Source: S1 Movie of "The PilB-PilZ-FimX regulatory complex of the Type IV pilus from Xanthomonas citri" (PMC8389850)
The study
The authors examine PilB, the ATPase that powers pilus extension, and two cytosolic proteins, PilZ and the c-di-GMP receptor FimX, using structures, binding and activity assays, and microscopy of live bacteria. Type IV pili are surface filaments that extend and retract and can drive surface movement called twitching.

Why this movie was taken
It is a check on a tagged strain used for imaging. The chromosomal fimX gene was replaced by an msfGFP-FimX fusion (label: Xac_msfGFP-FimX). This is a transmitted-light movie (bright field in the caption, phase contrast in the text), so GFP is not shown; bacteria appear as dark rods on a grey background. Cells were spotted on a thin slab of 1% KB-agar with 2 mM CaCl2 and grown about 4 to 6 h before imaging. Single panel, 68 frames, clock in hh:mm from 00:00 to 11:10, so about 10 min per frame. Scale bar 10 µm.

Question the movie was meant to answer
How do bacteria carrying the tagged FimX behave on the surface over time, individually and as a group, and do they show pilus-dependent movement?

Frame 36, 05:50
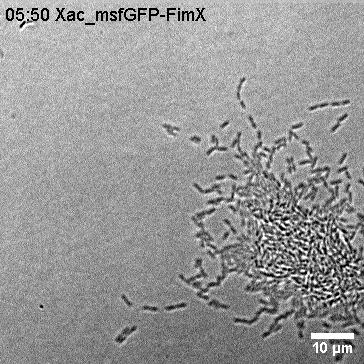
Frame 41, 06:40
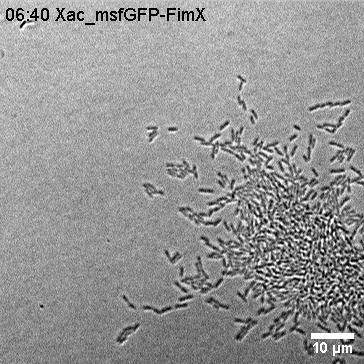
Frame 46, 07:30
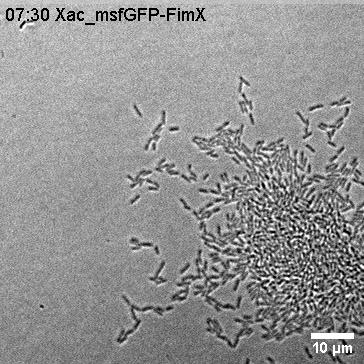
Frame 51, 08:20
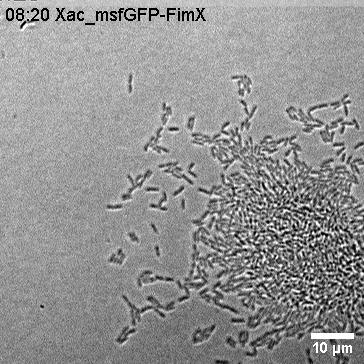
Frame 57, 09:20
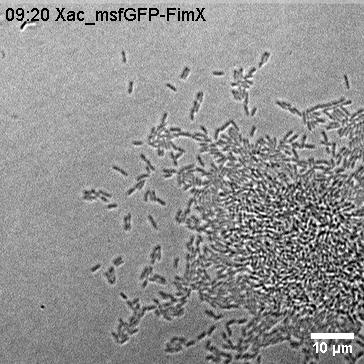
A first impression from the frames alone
One agar site stays occupied for over five hours while its group changes from chain tip to side-by-side block to star that sheds cells. Frames: the tip of the detached chain reaches this site by about 05:40. Cells remain within a few micrometres of it to the end, while colony and rafts rearrange around it. The group changes from chain (05:40) to compact block (07:50) to star-like cluster (09:20-09:50), releases a pair around 09:30, and later becomes a hub joined to the colony. The notes record the fixed tip at separate moments but not the persistence of the site. Inference: one or a few strongly attached cells, secreted matrix, or a local agar feature may hold passing cells, so that motile cells cycle around a sessile anchor. It is not established that the same cell stays there.

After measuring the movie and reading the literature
A bacterial outpost stays put, like some neighbours
A small bacterial group ahead of the colony stays in one place for over five hours while dividing, rearranging, gaining and shedding cells, but about a quarter of comparable spots at this colony's edge stay occupied as steadily, so no special anchor is needed to explain it.

Limits first. Cells are unlabelled and frames are 10 min apart, so whether one cell or lineage stays, and what holds it, cannot be tested. This is one site in one movie.

A colony spreading by twitching is expected to have wandering cells at its edge. The first reader saw one group that did not wander and suggested a sessile anchor, matrix or agar feature.

The group is real. A chain tip reaches the site around frames 31-35 and becomes a T-shaped pair, a side-by-side block, a star and finally a hub joined to the colony. A disc of 2.6 µm radius there holds cells in 33 of 33 frames, 31-63; with a smaller 1.6 µm disc one frame, 42, is empty before frame 64. A pair leaves around 09:30, as reported, and a single cell, apparently the former crossbar, leaves too.

Is the site unusual? Only mildly. Over 31-frame windows, and leaving out this site and a second obvious one, a median of 5 of 19 non-overlapping discs (1-9 by placement) were at least as steadily occupied by the 95% criterion. Among 14 detached groups its net movement, 2.9 µm, is mid-rank: 7 moved less and 6 more. Its maximum excursion is third lowest, which favours the first reader, though not beyond what 14 groups would give. A lower-left group is held even longer and also becomes a hub. In the PilZ and PilB strain movies, 18 of 45 and 8 of 20 discs were held over 20 frames. No dark or discrete feature is visible in the agar beforehand, only a faint bright excursion.

The simplest account is inference: an outpost kept occupied by division and exchange. The string goes from 4 to about 10 cells in 2.2 h by eye, faster than the colony area grows early on, and cells or rafts appear to join at frames 36-38, 53-55 and 61-62. So division alone is not established. A sessile lineage is possible, but nothing here singles it out.

The source paper uses the movie to show normal twitching. S11 Fig shows stills without comment on such groups, and Fig 4B shows wild-type cells leaving the colony alone or in small groups. The nearest known result is PMC6615863, in which P. aeruginosa lineages split into stayers and explorers; PMC5856753 shows polar adhesion shaping microcolonies. What is left as new is one unlabelled example in X. citri. I rate it real but ordinary.

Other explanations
1. Sessile anchor cell or lineage (c-di-GMP or matrix) with motile cells cycling round it: about 12%. For: low maximum excursion (2 of 13 others lower), unbroken occupancy, sessile lineages known in P. aeruginosa. Against: 5 of 19 ordinary discs match it; the apparent crossbar cell leaves; no label.
2. Mainly turnover, with visitors replacing one another: about 8%. For: joining at 36-38, 53-55, 61-62 and leaving at 44-45 and 57-58. Against: no empty frame in 33 and mostly stepwise continuity.
3. Local agar feature: about 4%. For: faint bright excursion before arrival. Against: no discrete feature; other held sites are scattered along the margin.
4. Imaging artefact: about 1%. Debris registers to within 0.8 px, frames are not repeated, and cells clearly divide and move.

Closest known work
Nearest: PMC6615863 (passages opened). In P. aeruginosa, high c-di-GMP lineages stay, move little and make microcolonies while others explore and detach. Same: some descendants stay while others leave. Differs: species, flow cell, tracked lineages and a c-di-GMP reporter.
PMC5856753 (passages opened). In E. coli and P. aeruginosa, stronger old-pole adhesion makes adhesion foci and drives daughter rearrangement. Same: microcolony rearranging about fixed points. Differs: direct adhesion measurement, other species.
PMC11868832 (passages opened). P. aeruginosa surface visit maps and microcolony formation. Differs: glass, 4 h, 30-cell colonies.
PMC5253354 was seen only as a search opening; the psl-trail paper only as a citation.
Left as new: only one description of this behaviour in X. citri on agar.

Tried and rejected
- The overlapping-disc null (45% of 623, 39% of 487) overstated how ordinary the site is; the non-overlapping count is 5 of 19 and replaces it.
- My first estimate of 3 cells growing to 12-14 by two divisions is withdrawn: it left out the lower chain cells and joining cells.
- Colony-censored survival flagged the target as engulfed at frame 52 though it is still separate, and a stricter mask did the same; not used. Those runs also gave mixed answers: with 7 px discs only 42% survived 24-30 frames and the target had one empty frame (42), so the result depends on disc size.
- Mean-shift centres can lock onto neighbouring cells, so drift values are approximate.
- The first drift specks were noise-limited; the first script failed.
- Debris contamination in S2 and S3 was a worry; excluding it hardly changed the fractions (31% and 33%).

